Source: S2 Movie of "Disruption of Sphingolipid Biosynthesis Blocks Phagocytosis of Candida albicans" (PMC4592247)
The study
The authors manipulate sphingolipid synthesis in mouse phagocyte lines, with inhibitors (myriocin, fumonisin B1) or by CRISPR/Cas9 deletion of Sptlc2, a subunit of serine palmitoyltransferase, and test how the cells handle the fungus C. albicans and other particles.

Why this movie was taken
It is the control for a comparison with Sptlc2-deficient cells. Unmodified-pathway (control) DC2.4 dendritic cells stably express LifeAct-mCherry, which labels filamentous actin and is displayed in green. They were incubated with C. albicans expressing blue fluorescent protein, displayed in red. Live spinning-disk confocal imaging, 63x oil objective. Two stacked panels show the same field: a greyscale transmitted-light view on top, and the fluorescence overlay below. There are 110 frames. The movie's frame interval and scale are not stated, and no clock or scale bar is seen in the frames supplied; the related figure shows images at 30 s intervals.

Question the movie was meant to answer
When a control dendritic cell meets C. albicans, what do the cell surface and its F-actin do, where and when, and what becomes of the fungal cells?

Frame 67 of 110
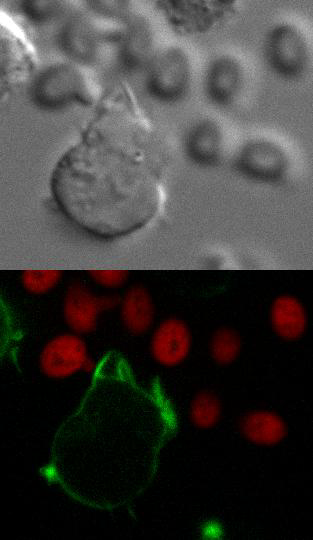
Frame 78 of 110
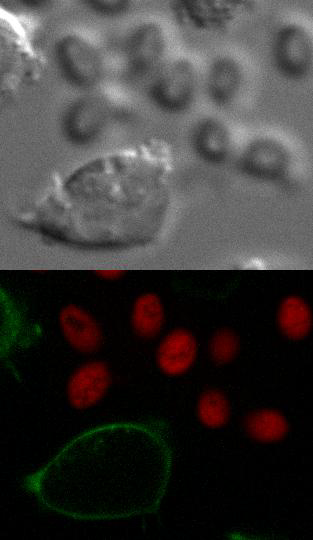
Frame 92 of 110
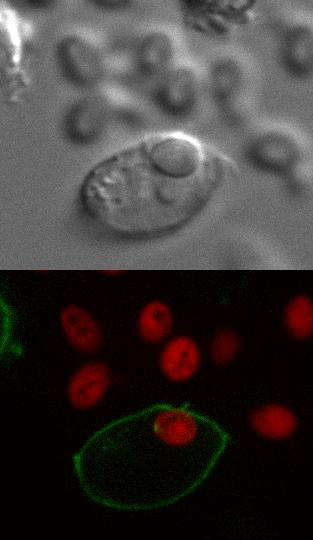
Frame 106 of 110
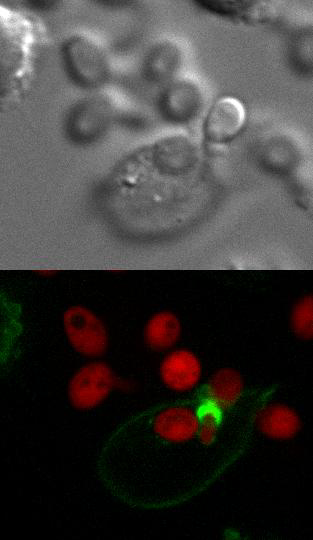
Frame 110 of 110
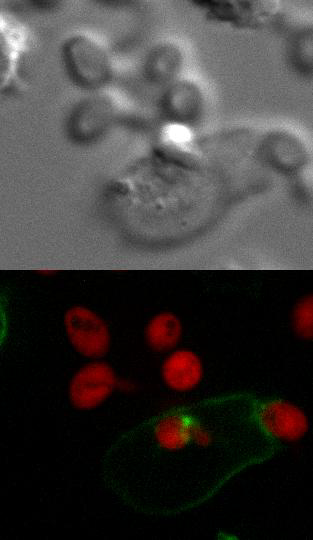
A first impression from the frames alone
The dendritic cell swings the mother yeast upright while holding its outgrowth, possibly bending the fungus at the neck. Frames: between 103 and 110 the mother cell moves across the dendritic cell's upper edge, becomes intensely refractile and leaves the BFP plane, while a slim BFP piece stays inside the outline beside an F-actin spot. Established: macrophages can fold long hyphae using actomyosin. Inference: the grip may exert torque and fold a short outgrowth at its neck, which would be a way to handle an object too long to enclose at once. The mother could also simply tip as the pseudopod underneath rises.

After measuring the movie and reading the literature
Immune cell tips a sprouting yeast, without clear bending
In one filmed event, a dendritic cell took in the sprout of a Candida cell first while the rest of the fungus swung round it and tipped out of focus, and in the six frames where the neck could be measured no bend developed in the image plane.

Limits first: this is 1 event in 1 control cell, in a single plane, and the movie ends before it is complete. The decisive tests (3D, a myosin II reporter or inhibitor, a cell-wall stain) cannot be run here. What follows is what was seen; its cause is untested.

After swallowing one yeast, the dendritic cell caught a second near frame 100. A blurred outgrowth is visible on it before contact, and the slim fluorescent piece is continuous with the mother at 103-107, so it is the fungus's own germ tube. Over 103-110, about 210 s if steps are 30 s as in Fig 6D, the mother moved 70 px and the tube tip 16 px. The mother then left the fluorescent plane and became bright in transmitted light. A free neighbouring yeast stayed still. The reported swing is therefore real.

The proposed bend at the neck is not supported. With the tube fitted independently of the mother, the neck angle stayed between -34 and -43 deg in frames 104-109, while the tube turned 69 deg. An artificial 20 deg swing of the mother shifted this measure by 21-24 deg, and rotating the whole object did not. Two of eight frames disagree: 103 and 110 read about 25 deg away from the others. At 103 saturated actin covers the tube, and a second measure found no change from 103 to 104; at 110 the tube touches the first yeast and the error is 22 deg. They are at opposite ends and deviate the same way, so they do not show a growing fold, but they keep rigidity from being proven. A bend in depth, or before 104, is not excluded.

F-actin behaved like a cup closing on the tube: saturated at 102-106, a ring at 107-108, then fading. I read this as germ-tube-first uptake with the mother pivoting about the held tube. Whether the cell levers it or it is dragged and lifted cannot be told. In the Sptlc2-deficient movie bright tipped yeasts occur without a typical cup, so tipping alone does not show a grip.

The source paper shows only the first yeast (Fig 6D), and Figs 4, 9 and 10 do not show the swing. The nearest opened paper, PMC3305454, already reports germ-tube-end-on uptake by macrophages; PMC8053999 reports actomyosin folding of engulfed hyphae, and PMC5897098 actin cuffs. What is left is one dendritic-cell example, with no progressive neck bend in the image plane.

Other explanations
1) The cell folds the fungus at the neck (first reader's inference), about 15%. For: frames 103 and 110 differ by about 25 deg; a bend in depth is not excluded; tube partly in plane while the mother is not at 109-110. Against: no trend across 104-109 in a test that reads a 20 deg swing; the two deviating frames lie at opposite ends and deviate the same way, so they do not form a progressive fold; a check shows no change from 103 to 104. 
2) The mother is tipped only by the rising pseudopod or by meeting the first yeast, with the tube grip playing no part, about 10%. For: tipped bright yeasts without a typical cup in S3. Against: the tip hardly moves and the actin ring is on the tube. 
3) The slim piece is another fungus, about 2%. Against: continuous with the mother at 103-107; outgrowth seen before capture. 
4) Drift, refocus or compression creates the motion, about 2%. Against: free neighbour stays put. Compression does degrade the red channel under saturated green at 102-103.

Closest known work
Nearest: PMC3305454 (passages opened). Same: C. albicans germ tubes taken up germ-tube-apex-end on, within minutes. Differs: J774.1 macrophages, and no swing of the outside mother in the passages read. PMC8053999 (passages opened): macrophages fold engulfed hyphae, often at septa, needing actin and myosin II; there filaments bend, here no progressive bend was measured. PMC5897098 (passages opened): stable actin cuff on partly engulfed hyphae; here the actin fades within minutes. PMC3694848 (passages opened): F-actin cuffs round Candida-BFP hyphae in RAW cells. PMC3022777 (passages opened): Dictyostelium gathers actin at, and may cut, a yeast bud neck; no cut seen here. PMC7416115 (passages opened): elongated targets. PMC2820528 (abstract opening only): dendritic-cell fungipods. Left as new: one dendritic-cell example of a mother swinging round a held germ tube.

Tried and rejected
The first neck measure looked constant, but in its control +40 deg read -9.5 against -7.5 at 0, because its window followed the mother; discarded. The tip and distance values in a check used that same fit, so they were replaced by a check (tip net 16 px instead of 19). The replacement's control worked for swings of 20 deg, but 10 deg swings (-28, -54) are near its error. DIC brightness as a tilt measure was rejected: focus changes it, and bright tipped yeasts occur in S3 without a cup. The mask segmentation of a check merges with the first yeast from 108.

